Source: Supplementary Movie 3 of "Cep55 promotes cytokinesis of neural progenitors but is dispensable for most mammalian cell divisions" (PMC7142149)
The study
In mammalian cell lines, Cep55 recruits the ESCRT machinery to the midbody, at the centre of the thin bridge joining two daughter cells, for abscission (the final cut). The authors delete Cep55 in mice and in cultured primary mouse cells and test what it does in different cell types.

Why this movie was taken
It is part of the live imaging of adherent neural progenitor cells derived from E13.5 mouse cortex. These cells are Cep55F/F; R26-CreERT2/+ and were given 4-hydroxytamoxifen (4-OHT), which activates Cre and deletes Cep55. The matching control, the same genotype with ethanol, is a separate movie. Single panel, transmitted light (described as bright-field), grey scale, no fluorescent marker. According to the methods, imaging was on an Incucyte with a 20x objective. The printed clock runs from -10 to 1380 min, about 10 min per frame over 140 frames; what time zero marks is not stated. Scale bar 10 µm. Arrows may appear; the first indicates the cell to follow.

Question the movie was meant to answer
What does the indicated cell do over the recording after Cep55 deletion, and how does any division proceed and end?

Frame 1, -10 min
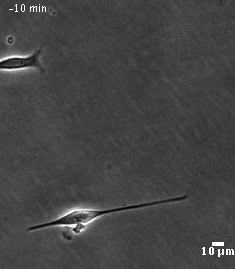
Neural progenitors from embryonic mouse cortex, grown here as isolated adherent cells, cycle between a stretched interphase form and a rounded mitotic one. A progenitor entering mitosis normally loosens its adhesions and rounds up, separates its chromosomes on a spindle, and closes an actomyosin furrow until only a thin, microtubule-filled bridge joins the daughters. In cell lines, Cep55 at the midbody recruits ESCRT proteins, whose filaments help cut that bridge. Here 4-OHT has been used to make Cre delete Cep55, so the test falls on the last step: whether the daughters separate, stay tethered, fuse back into one binucleate cell, or die. Nothing in transmitted light reports Cep55 itself, so its loss is inferred from the treatment.

The progenitor low in the field is in interphase: it is spread and bipolar, its flattened, granular body extending one process of about 70 µm and a shorter one of about 25 µm, with no rounding, furrow or daughter. Such processes are probably held out by microtubules and anchored by adhesions. Its nucleus is not clear enough to count. Small refractile bodies touch its flank, probably debris or remnants of a dead cell. A second elongated progenitor lies at the field's edge, and no arrow yet shows which to follow.

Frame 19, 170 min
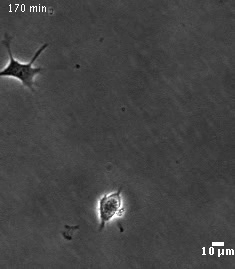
The indicated progenitor starts to divide and takes the division back within about half an hour. It rounds within 10 min, recoiling along its long process, so the spread cell of my first note was probably already at the brink of mitosis. At 0 min an arrow marks it as a sphere with one central dark mass, probably condensed chromosomes. By 20 min it has split into two round lobes, each with a bar-like dark mass, as expected when a furrow closes between segregated chromosomes. The lobes are pressed together at 30 min, and by 40 min one outline holds both masses on either side of a pale line, so the furrow or its young bridge has probably regressed.

At 50 min the round body is about as wide as the mother was at 0–10 min, which fits both halves lying inside it. A pair of masses shows again at 90–100 and 130 min, then the cell flattens and pushes out short processes at 140–170 min, as cells do on leaving mitosis. It is probably binucleate, though nuclear boundaries are not resolved and tightly pressed daughters could look similar. In HeLa cells without CEP55 the bridge eventually regresses, and in Cep55-knockout mouse neural stem cells about a quarter of divisions fail in this way (PMC9603694). One cell cannot establish the cause here. The neighbour stays spread and motile.

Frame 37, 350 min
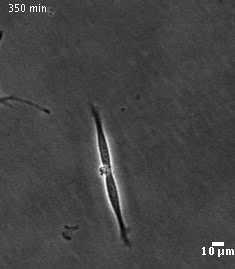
The progenitor, probably binucleate, respreads as one cell and then begins to pull itself into two. Until 290 min it wavers between rounded and weakly spread, with short processes and no furrow, so this is probably fluctuating contractility and adhesion rather than a new mitosis. By 320 min it is flat and multipolar, and at 330 min it is one continuous column about 70 µm long and nearly even in width, with fringed ends. Only as it stretches to about 115 µm by 350 min, probably by microtubule-supported growth pulling against new adhesions, does a shallow neck form midway, beside the refractile debris.

Each half now carries an oval, nucleus-like outline. Because the neck appears in a body that had none, it is more likely two nuclei being drawn apart in one cytoplasm than a bridge left from the earlier division. Two daughters pressed end to end and now sliding apart could look similar, so whether the neck can refill should help decide. In other cells, daughters left unseparated after failed abscission can pull apart by traction once attached, a process called cytofission (PMC6702736). The neighbour, still motile, has mostly left the field.

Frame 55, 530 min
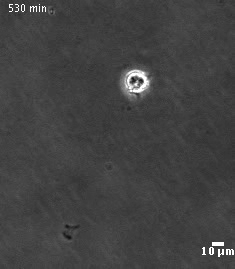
The progenitor twice tries to pull itself apart by traction, without rounding or furrowing first, and both attempts fail. The neck, marked by a second arrow at 360 min, becomes a thin strand about 95 µm long by 380 min, between two spread bodies migrating in opposite directions. By 390 min the whole unit has recoiled into two small, touching round lobes; at 400 min one outline holds both, and at 410 min there is one tapering, multipolar body with no neck. A new neck forms by 420 min, carries a third arrow at 430, and leaves two bodies strung over about 130 µm at 470 min. Opposed leading edges probably stretch the neck until adhesions slip and actomyosin tension recoils it.

The neck's refilling suggests open cytoplasm, so this resembles cytofission of a binucleate cell more than two daughters on an uncut bridge. The lobes at 390 min come from two halves already drawn apart, whereas those at 20 min came from one sphere, so the earlier division reading stands.

By 480 min one round body remains, nearly as wide as the rounded mother at 0 min and much wider than one lobe at 390. It also carries the debris that hung on the other half at 470 min, so losing a half is unlikely. It flattens briefly at 490 and 510 min, then is round and clumped inside at 530 min, fitting contraction, mitotic rounding or early death.

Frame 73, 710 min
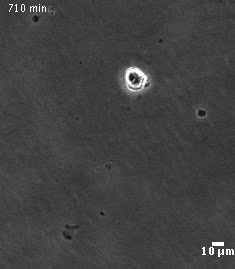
The progenitor stays mostly rounded for three hours without dividing, so I now favour weak adhesion with high cortical contractility over the mitotic rounding I offered at 530 min. Normal progenitor mitosis usually takes about an hour or less, and no furrow or pair of lobes is seen here. Short processes at 590–610 min and a spindle-shaped outline with a stubby process at 650 min suggest brief attempts to respread. By 660 min the cell has withdrawn again, probably because new adhesions fail against actomyosin tension, much as it wavered before 290 min.

Those attempts show that it was still alive and able to remodel its cytoskeleton at 650 min. At 710 min it remains refractile and compact, about 18 µm across, without overt fragmentation. The small dark bodies at its margin are probably the debris it carried when stretched, although blebs could look similar, and early death remains possible. The body keeps the width it had at 530 min and no second daughter reappears, which fits both halves lying within it, but the nuclei are unresolved.

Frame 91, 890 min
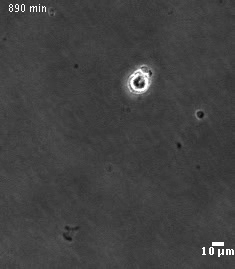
The progenitor has stopped trying to respread, which points more toward failing adhesion or a slow decline than the wavering I described before. It stays a compact, refractile body about 18–20 µm across, with no clear process, furrow or second daughter. It has now been mostly rounded for nearly seven hours, far longer than a normal mitosis. Its interior changes with the view: most often it is one dark clump, but at 830 and again at 870 min two dark masses lie side by side with a paler line between them, as two nuclei would. Because no mass ever moves off and the pair comes and goes, this is unlikely to be chromosome separation. A prolonged mitotic arrest with clumped chromosomes is still possible.

A small cluster of dark bodies stays attached but lies on different sides of the cell from one time to the next. It is probably the debris seen earlier, carried round as a weakly anchored cell turns, which could also explain why the two masses show only at some times. The cell has not clearly broken up or shrunk, so death is not established. In Cep55-knockout mouse brain, p53 rises in binucleate neural stem cells and p53-dependent cell death follows (PMC9603694), but nothing here reports that pathway.

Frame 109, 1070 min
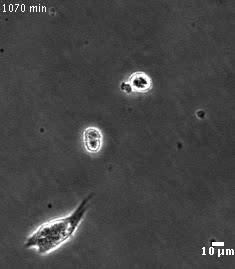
The original progenitor still fails to respread, while two unrelated cells join it. A second round cell enters from the field's edge at 940 min and by 950 lies about 30 µm away, so it is not a daughter. It then shifts about 60 µm in 30 min, fast for crawling, as a loosely attached cell drifting in would.

The newcomer attaches briefly as a two-ended spindle at 1020 min, already with two dark masses inside, then rounds again. By 1070 min it is an oval of about 15 by 22 µm with a line between two granular halves. Because the two masses were there 50 min earlier, in a spread cell, this is unlikely to be early cytokinesis. Two nuclei in one cell or two daughters pressed together fit better.

The original shows two dark masses with a pale line between them at 1030–1040 min but one clump again at 1070, while the attached debris swings around it. Two nuclei seen at changing angles could do this, though a lobed nucleus is possible, and nothing segregates.

A third, larger progenitor crawls in behind its leading process from 980 min, showing that this substrate still supports adhesion. Its rear rounds at 1040 min before the body flattens again.

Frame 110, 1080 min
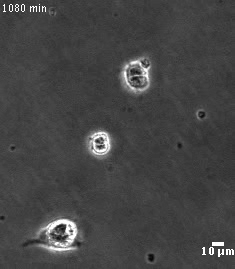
The original progenitor again shows two compartments, now more clearly because it has flattened. Within 10 min it changes from a compact body about 18–20 µm across to one about 21 by 26 µm and less refractile, with a line across the middle and a dark, granular mass on each side. A furrow can close this fast, but a similar pair with a pale line was already present at 1030–1040 min, and the attached debris has swung round. The cell has therefore more probably turned and flattened to reveal two halves that were already there than just divided. The line could be the gap between two nuclei in one cell or apposed membranes. Without a deep waist or visible bridge, neither a binucleate cell nor separate daughters is settled.

The newcomer keeps its midline but shortens to about 16 by 19 µm, which fits a compact pair of masses rather than progressing division. The third progenitor withdraws its leading process and partly rounds, keeping a thin tail, probably turning or starting mitotic rounding.

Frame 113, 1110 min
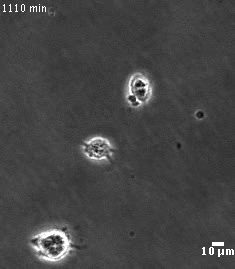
The original progenitor is probably turning as a loosely anchored body with two halves. It still shows two masses at 1090 min, becomes a compact sphere with one dark interior by 1100 min, then shows two masses across a midline again at 1110 min, now an oval about 19 by 25 µm. Its attached debris swings from side to side over the same steps, as expected if the halves are sometimes seen end-on. The debris can be seen outside the pair at 1090 and 1110 min, so it is not one of the two masses. A pair that comes and goes without moving apart further weakens a division at 1080 min, but a binucleate cell and two tightly pressed daughters still look alike.

The newcomer begins to attach: it shows two masses in one flattening outline at 1100 min, sends short processes from both sides by 1110 min, and its midline then fades into one granular body. Its halves may share one cytoplasm, or spreading may have overlapped two cells. The third progenitor rounds further while keeping thin processes, probably retraction fibres, which fits mitotic entry or simple contraction; no chromosome plate is resolved.

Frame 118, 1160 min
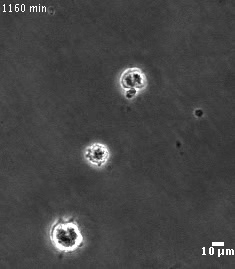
The original progenitor is alive and again trying to attach, so rolling alone no longer explains its changing shape, and the decline I suggested at 890 min was not irreversible. It puts out a short pointed process at 1120 min, rounds by 1130, flattens to about 22 by 28 µm at 1140, then rounds again. New adhesions probably keep losing to cortical tension. At 1160 min two dark masses lie side by side within one smooth outline. The pair's recurrence favours two nuclei in one cell, though a lobed nucleus or tightly pressed daughters could look similar, and no cut is seen.

The newcomer withdraws its processes within 10 min and becomes knobbly by 1160, suggesting blebbing from contractility or early death. The third progenitor completes rounding to about 25 µm, with retraction-fibre-like remnants. This strengthens the case for mitotic entry, but no chromosome plate or furrow is visible.

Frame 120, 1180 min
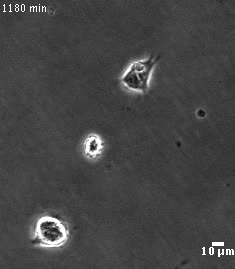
The original progenitor has regained its footing: within 20 min it goes from a sphere of about 21 µm to a flat, three-cornered cell about 32 µm across. It sends out a pointed process by 1170 min and two or three anchored corners by 1180, so new adhesions are, for now, holding against cortical tension. Such spreading is interphase behaviour and makes a prolonged mitotic arrest unlikely. Both granular regions stay within one outline and no daughter leaves, which fits a binucleate cell, but overlying debris and internal lines keep the nuclei from being counted.

The newcomer shrinks to about 16 by 20 µm, with a knobbly rim and a smaller dark core, leaning toward early death, though strong contraction could look similar.

The third progenitor stays round but shifts about 13 µm, and a thin process of 15–20 µm seen at 1170 min is gone by 1180. This weakens my case for mitotic entry: its mottled interior shows no clear plate or furrow, so contraction during migration fits as well.

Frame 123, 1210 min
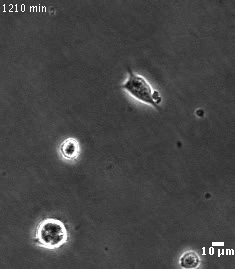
The original progenitor keeps its regained adhesion and repolarizes, swinging its long axis by roughly a right angle. It narrows at 1190 min, partly withdraws into an oval by 1200 while keeping one tail, then by 1210 is a spindle about 45 µm long including its processes, with two anchored corners opposite that tail. Old adhesions probably release as new ones form along another axis. Its debris slides off the body onto its flank, clearing the view: two granular regions seem to lie within one outline at 1200, with no waist between them. This fits a binucleate cell, but no nuclear boundaries are clear enough to count.

The newcomer extends a short process at 1190 min, withdraws it by 1200 and regains a smoother rim, so my lean toward early death was too strong.

The third progenitor stays about 25 µm round for another 30 min, with clumped contents but no clear plate or furrow; slow mitosis or sustained contraction both remain possible. Another cell enters at the field's edge and is round by 1210.

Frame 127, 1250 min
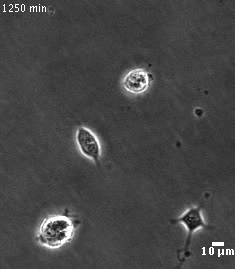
The original progenitor loses its regained adhesion: between 1210 and 1220 min its 45 µm spindle collapses into a sphere of about 20 µm, so my "holding" was short-lived. It half-flattens at 1240 min, then rounds again, probably because cortical tension keeps outpulling new adhesions. Collapse within one step, followed by renewed flattening, fits contraction better than mitosis. Two masses are hinted at in 1240 but not at 1250 min, no furrow or second daughter appears, and binucleation remains unproven.

The newcomer spreads in the same period, sending out processes by 1240 min and becoming a spindle about 30 µm long with one tail by 1250. That argues against the early death I once suggested. One outline polarizing as a unit favours a single cell, though a faint line across its middle leaves two pressed daughters possible.

The third progenitor extends short processes from a still-round, clumped body without a furrow, again favouring contraction. The edge cell spreads within 10 min and crawls in, so the substrate still supports attachment.

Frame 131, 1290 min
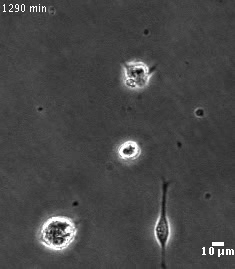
The original progenitor continues its tug-of-war between adhesion and contraction. It is a tight sphere at 1260 min, flattens to about 25 µm at 1270 with two or three dark clumps, and by 1290 pushes out pointed corners that probably mark new adhesions. A small vesicle-filled body, about 8 µm wide, appears at its margin by 1280 min and then overlaps it. This may be a bleb or its attached debris, but it is too small for an equal daughter. No furrow forms.

The newcomer changes faster: it rounds by 1260 min, re-forms a two-ended spindle by 1270 and is round again by 1280. The line between two nucleus-like regions reappears at 1270, so two nuclei in one cell or two pressed daughters remain possible.

The third progenitor, round or nearly so for over two hours without a furrow, increasingly favours sustained contraction, though delayed mitosis is possible. The edge cell extends a forked leading process and becomes bipolar, over 70 µm long, so sustained spreading is still possible here.

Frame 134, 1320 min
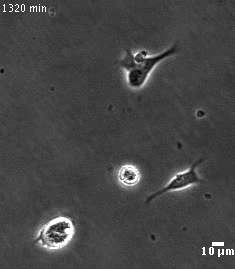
The original progenitor rebuilds its adhesions in about 30 min. It flattens into a pear shape by 1300 min, gains three corners by 1310, and by 1320 spans about 50 µm behind a process probably supported by microtubules. Its attached debris now lies over the body between two processes, leaving one clear dark, nucleus-like oval beside it. A second nucleus could be hidden under the debris or overlap the first, so this view does not count them. Debris cannot explain the earlier pairs at 1090–1110 and 1160 min, when it was visible outside both masses, so binucleation remains the better reading.

The edge cell loses its sustained spread. By 1300 min its 70 µm bipolar body has recoiled about 40 µm to its leading tip and rounded, probably because front adhesions held while rear ones released, and by 1320 it is a spindle again on a new axis, far too fast for mitosis. Sudden rounding by recoil is thus not peculiar to the original.

The newcomer stays round and shifts about 20 µm after 1310 min, as a loosely attached cell would. The third progenitor becomes oval with a short process, but shows no furrow.

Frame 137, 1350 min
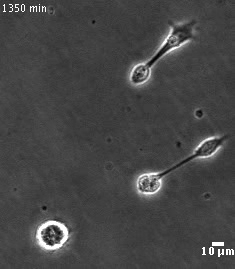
The original progenitor polarizes along one axis and starts a third attempt to pull itself in two. It drops its competing process and by 1340 min is one continuous column, nearly even in width, with the debris midway. By 1350 it is about 70 µm long, with a fan-shaped leading edge, a thin neck and a rounded rear body. Actin-driven spreading at the front probably stretches the cell against its rear. This repeats the sequence of 330–350 min, again without rounding to divide or furrowing first. The rear contains a nucleus-like mass, but debris lies over the front, so two nuclei pulled apart and one lagging nucleus still look alike.

The edge cell and newcomer now resemble bridged daughters, but they are not products of a division seen here. The edge cell's tail was clearly separate at 1320–1330 min, touches the newcomer at 1340, then both shift together, so the tail probably sticks to it and tugs it along. A joining strand alone therefore does not identify an uncut division bridge. The strand at 380 min differs in that a single continuous body drew it out and took it back.

The newcomer's midline returns with a slight notch. The third progenitor loses its process and rounds again, without a furrow.

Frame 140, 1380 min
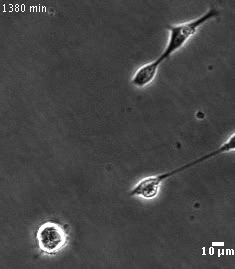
The original progenitor ends the recording still trying to pull apart, stretched to about 95 µm as two swellings joined by a neck. Its front narrows from a fan into one long process, probably microtubule-supported. Its rear stays in place, flattens and gains a pointed tip, so both ends are anchored and pulling. This is the third neck drawn out of one continuous body, and the first two refilled, which favours a binucleate cell attempting cytofission over daughters held on a bridge left from the division at 20 min. No cut is seen, so the outcome of this attempt is unknown. Nuclei and a midbody are not resolved, so neither two nuclei nor the absence of a bridge is shown directly.

The newcomer's midline deepens into a one-sided notch by 1370 min. At 1380 a rounded region with a dark core lies against a flatter, tailed part. Two pressed cells or one lobed, binucleate cell could look like this. Its strand to the departing edge cell lengthens from about 35 to 55 µm without breaking, so this attachment can bear load.

The third progenitor remains round without a furrow, more than three and a half hours after rounding; sustained contraction or mitotic arrest remains possible.

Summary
Neural progenitors hold a stretched interphase shape by balancing adhesion and microtubule-supported processes against actomyosin tension. They round to divide, then furrow and, normally, cut the bridge between the daughters. The progenitor treated to delete Cep55 rounded by 0 min, split into two lobes by 20 min and was back in one outline, with two dark masses, by 40 min. The furrow or its young bridge probably regressed, leaving a binucleate cell.

It respread as one column by 330 min, then drew out a neck that reached about 95 µm by 380 min, recoiled by 390 and refilled by 410. A second neck formed by 420 min and collapsed into one round body by 480. The cell then stayed mostly rounded until about 1160 min, probably because adhesion was weak, with two dark masses showing at intervals. From 1180 min it spread and collapsed repeatedly. A third neck formed at 1350 and persisted at 1380 min, uncut, when the cell was about 95 µm long. It was alive throughout. Other progenitors entered from the field's edges and also rounded and respread.

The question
The first arrow, at 0 min, marks the rounded progenitor followed here; those at 360 and 430 min mark its first two necks. The division began and failed early, between 20 and 40 min. The later splits came without mitotic rounding, from a continuous body, and the first two reversed completely. This fits a binucleate cell attempting cytofission, separation by traction, better than an original bridge waiting for abscission; the authors' caption likewise calls them attempts of a binucleated cell to divide. Losing a half near 480 min is unlikely: the round body was about as wide as the original mother and kept the debris from the other half. Nuclei and midbody are not resolved, so binucleation is inferred. In the separate control movie the marked cell also rounds and spreads as one column at 60 min, but becomes two bodies by 80 min that remain linked by a strand and are apart by 340 min. One cell of each kind, with Cep55 loss only inferred, cannot establish the cause.

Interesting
First, the cell drew out a neck three times, and the first two collapsed within 10 min of being fully stretched. I am fairly confident that traction drives the stretch and lost adhesion the recoil. H2B and membrane markers, with photoactivated GFP to test exchange, would show whether two nuclei share one cytoplasm. Stronger laminin coating should help the split finish if adhesion limits it.

Second, two cells that were separate at 1320–1330 min become joined by a strand that lengthens to about 55 µm by 1380 min. The contact bears load and imitates a division bridge. I am fairly sure it formed by contact, but not whether cytoplasm connects. A midbody marker and the same exchange test would tell.

Third, the third progenitor stays round or nearly so from about 1160 to 1380 min without a furrow. Mitotic arrest or sustained contraction could explain this, and my confidence in either is low. H2B imaging with a cyclin B reporter would separate them.

